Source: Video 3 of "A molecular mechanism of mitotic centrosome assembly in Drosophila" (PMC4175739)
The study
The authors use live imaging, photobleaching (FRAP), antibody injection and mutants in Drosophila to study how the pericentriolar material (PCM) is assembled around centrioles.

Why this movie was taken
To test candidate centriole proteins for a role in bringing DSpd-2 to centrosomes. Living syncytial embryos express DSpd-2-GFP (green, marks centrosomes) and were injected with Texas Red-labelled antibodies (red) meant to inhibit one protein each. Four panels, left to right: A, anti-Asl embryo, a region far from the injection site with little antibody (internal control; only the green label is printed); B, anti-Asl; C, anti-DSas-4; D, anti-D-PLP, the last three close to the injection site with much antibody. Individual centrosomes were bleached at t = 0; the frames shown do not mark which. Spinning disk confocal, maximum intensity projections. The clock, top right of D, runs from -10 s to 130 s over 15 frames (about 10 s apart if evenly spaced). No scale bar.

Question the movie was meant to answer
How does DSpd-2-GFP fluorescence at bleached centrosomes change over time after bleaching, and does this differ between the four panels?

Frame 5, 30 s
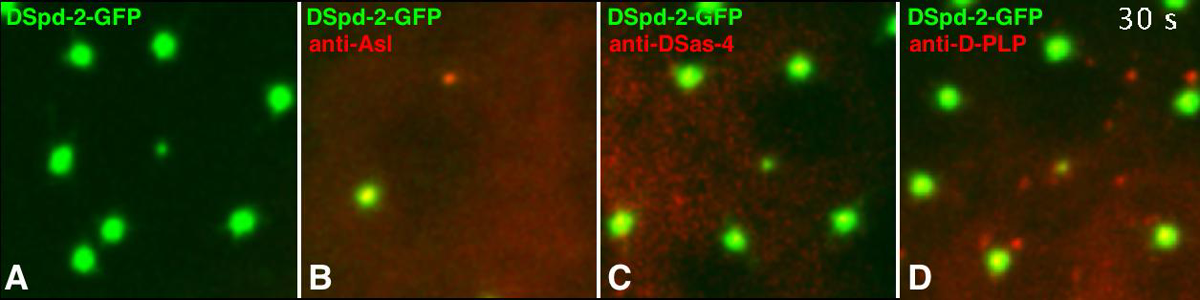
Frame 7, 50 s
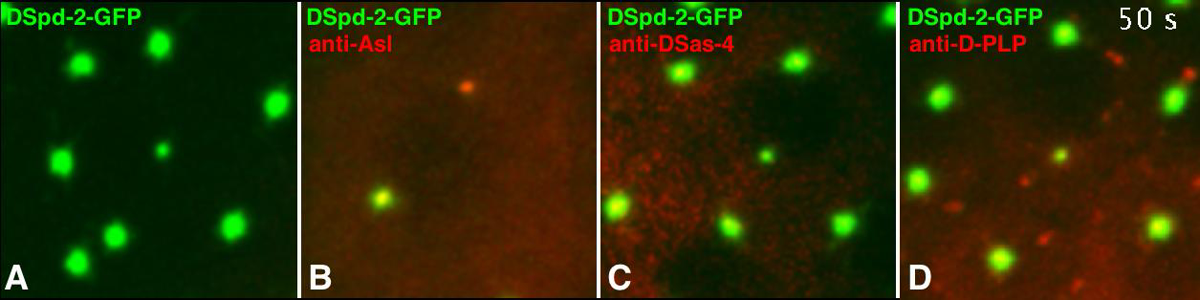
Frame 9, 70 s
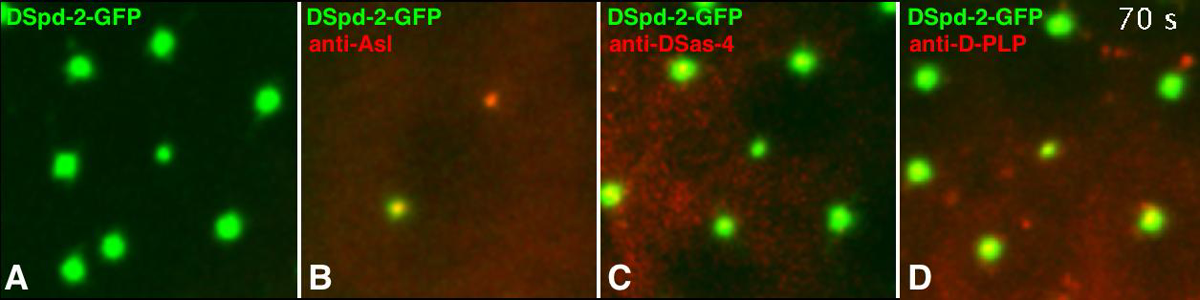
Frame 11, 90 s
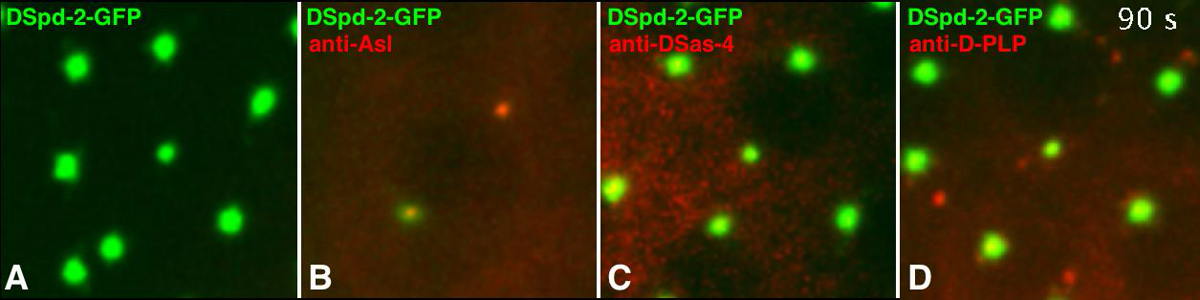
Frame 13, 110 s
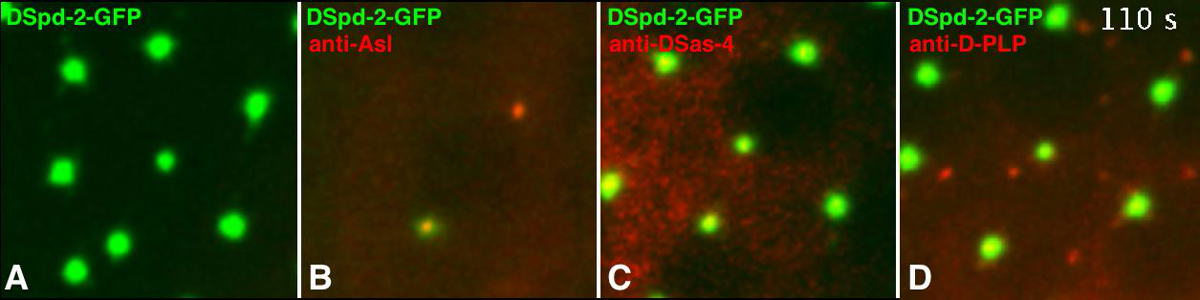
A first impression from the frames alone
Existing PCM loses DSpd-2 under anti-Asl, then stops at about half, still densest at its core. Seen: DSpd-2-GFP at this unbleached centrosome falls from about 30-50 s to 90 s, then holds or rises slightly to 130 s, while its antibody core stays visible. If new DSpd-2 enters only at the centriole and moves outward, a complete block should empty the centre first and continue to near-complete loss. Instead the remainder stays centred and the loss halts. Inference: there may be a mobile pool plus a more stable one, for example held in the Cnn scaffold or at the centriole, or some recruitment may escape the block. The 90 s dip coincides with a dip in antibody signal, so focus or movement probably exaggerates the loss before the plateau.

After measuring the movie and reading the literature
One centrosome shrinks near injected anti-Asl antibody
Near an injected antibody that blocks arrival of the protein DSpd-2, the one unbleached fly centrosome that could be measured lost about half of its DSpd-2 in two minutes, but the cause and the apparent halt in the loss are not established.

The cause of this shrinkage could not be tested: it is one centrosome in one embryo, with no repeat, no unclipped image and no cycle-stage marker. The one rate test I could run gave conflicting answers.

DSpd-2 enters fly centrosomes at the mother centriole and moves outward, and Asl is needed for that entry. If anti-Asl cuts the supply while loss continues, a centrosome that was never bleached should shrink.

The only measurable one does (1 of 1). Its DSpd-2-GFP falls to 0.52 of the start by 130 s, and its unclipped edge to 0.47. In the other panels 13 of 14 unbleached centrosomes are steady (0.95-1.07). The exception, in the anti-DSas-4 panel, falls to 0.78, or 0.69 at its edge, so shrinking is not unique to anti-Asl. In Video 4, 7 of 7 tracked untreated centrosomes stay at 0.85-1.05.

The halt is undecided. At 90 s the green and antibody signals dip together (r = 0.92), while the partner's antibody core does not dip, pointing to a local focus shift. Without those frames the total fits one decay to zero; with them, and especially in the edge signal, a break fits better. A stable pool is therefore neither shown nor excluded.

The bright centre does not by itself argue against outward movement. The bleached partner shows that some new DSpd-2 still arrives, levelling off near 13% of start and staying narrow. Subtracting it leaves a flatter remainder, but with half the subtraction the remainder is still peaked, and equal input is assumed.

Whether loss is faster than normal is unknown. Using clipped totals, old protein leaves with a half-time of 72-86 s, against 58-64 s in the other panels. Using the unclipped edge it is 73-84 s against 113-147 s. Clipping biases the first comparison and outward movement the second.

Continued loss with reduced replacement remains the simplest account, at about 60%. A normal pre-mitotic fall in Spd-2 is a live rival, because the nuclear shadow fades at 110-130 s. Local depth or antibody effects and imaging bleach are not excluded.

The source paper reports the 75% cut in incorporation and plots only early recovery of bleached centrosomes; its Discussion states the replacement principle. Later single-molecule work shows Spd-2 entering near the centriole and leaving further out. What remains is a single, expected consequence that I did not find described. An older paper on anti-Asl (Conduit 2010) could not be read.

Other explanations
1) Stable DSpd-2 pool (Cnn- or centriole-held), so a real halt (about 13%). For: wing with all frames favours a broken line (32.6, or 36.7 counting the breakpoint, v 47.4); last two totals lie above the all-frame fit by 0.07 and 0.09 of start; Cnn maintains DSpd-2 (Fig 8). Against: the break lies in the focus frames; total without them prefers one decay to zero.
2) Normal pre-mitotic fall of Spd-2, or a difference in stage (about 12%). For: nuclear shadow fades at 110-130 s (centre/median 0.62 to 0.91); Spd-2-GFP declines well before nuclear envelope breakdown (PMC9156973). Against: most centrosomes in other panels are steady, but their stage need not match, so not excluded.
3) Local depth, focus or antibody effect unrelated to Asl (about 10%). For: C3 in the anti-DSas-4 panel also loses green while its red rises; the panel B centrosome moves about 100 px. Against: red at 120-130 s is at or above its early level, so focus alone does not halve green. Green/red falls from 3.1 to 1.3, but rising antibody adds to that.
4) Imaging bleach without replacement (about 5%). Controls are refilled, so their steadiness limits but does not exclude it.

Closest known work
Nearest, PMC4175739 (source, opened): anti-Asl cuts DSpd-2 incorporation by about 75%; DSpd-2 moves outward and is replaced centrally. What is left as new: following the unbleached pool under the block, in one centrosome.
PMC11804907 (opened): single Spd-2 molecules bind about 345 nm from the centriole and leave at about 762 nm; TACC scaffolds cut off from the centriole disassemble. Same principle, no anti-Asl hit in the passages returned.
PMC3988887 (opened): photoconverted Cnn moves outward and is replaced centrally; a dark hollow appears in old protein when microtubules are removed. Cnn, not DSpd-2.
PMC9156973 (opened): Spd-2 normally falls before nuclear envelope breakdown; stable and unstable scaffold forms are modelled. A rival explanation.
PMC6733597 (opened): Cnn maintains Spd-2; centriole supply may set PCM size. No matching measurement in the passages returned.
PMC4631861 (opened): Spd-2 incorporated only around mothers; no Asl block in the passages returned.
Conduit et al. 2010 (anti-Asl and Cnn incorporation) and Cabral et al. 2019 are cited in these papers; my searches returned no open copy, so they were not read and could contain this result.

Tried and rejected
Withdrawn from my first version: that loss runs at the normal rate. The wing test added now disagrees with the clipped totals. Also softened: the halt is undecided, not refuted, since the wing with all frames favours it.
Centre emptying: only suggestive. Remainder centre/ring is 1.10-1.21 at full subtraction, 1.23-1.31 at half, 0.98-1.15 at 1.25 times. The centre-poor remainder in controls A, C and D is exaggerated by clipped unbleached centres, so it is not a clean positive control.
Repeated frames: none. Red bleed-through: a panel A centrosome gives red 0.7-1.6k against green 72k, negligible. In v004 two cnn tracks jumped onto the printed label and were discarded.

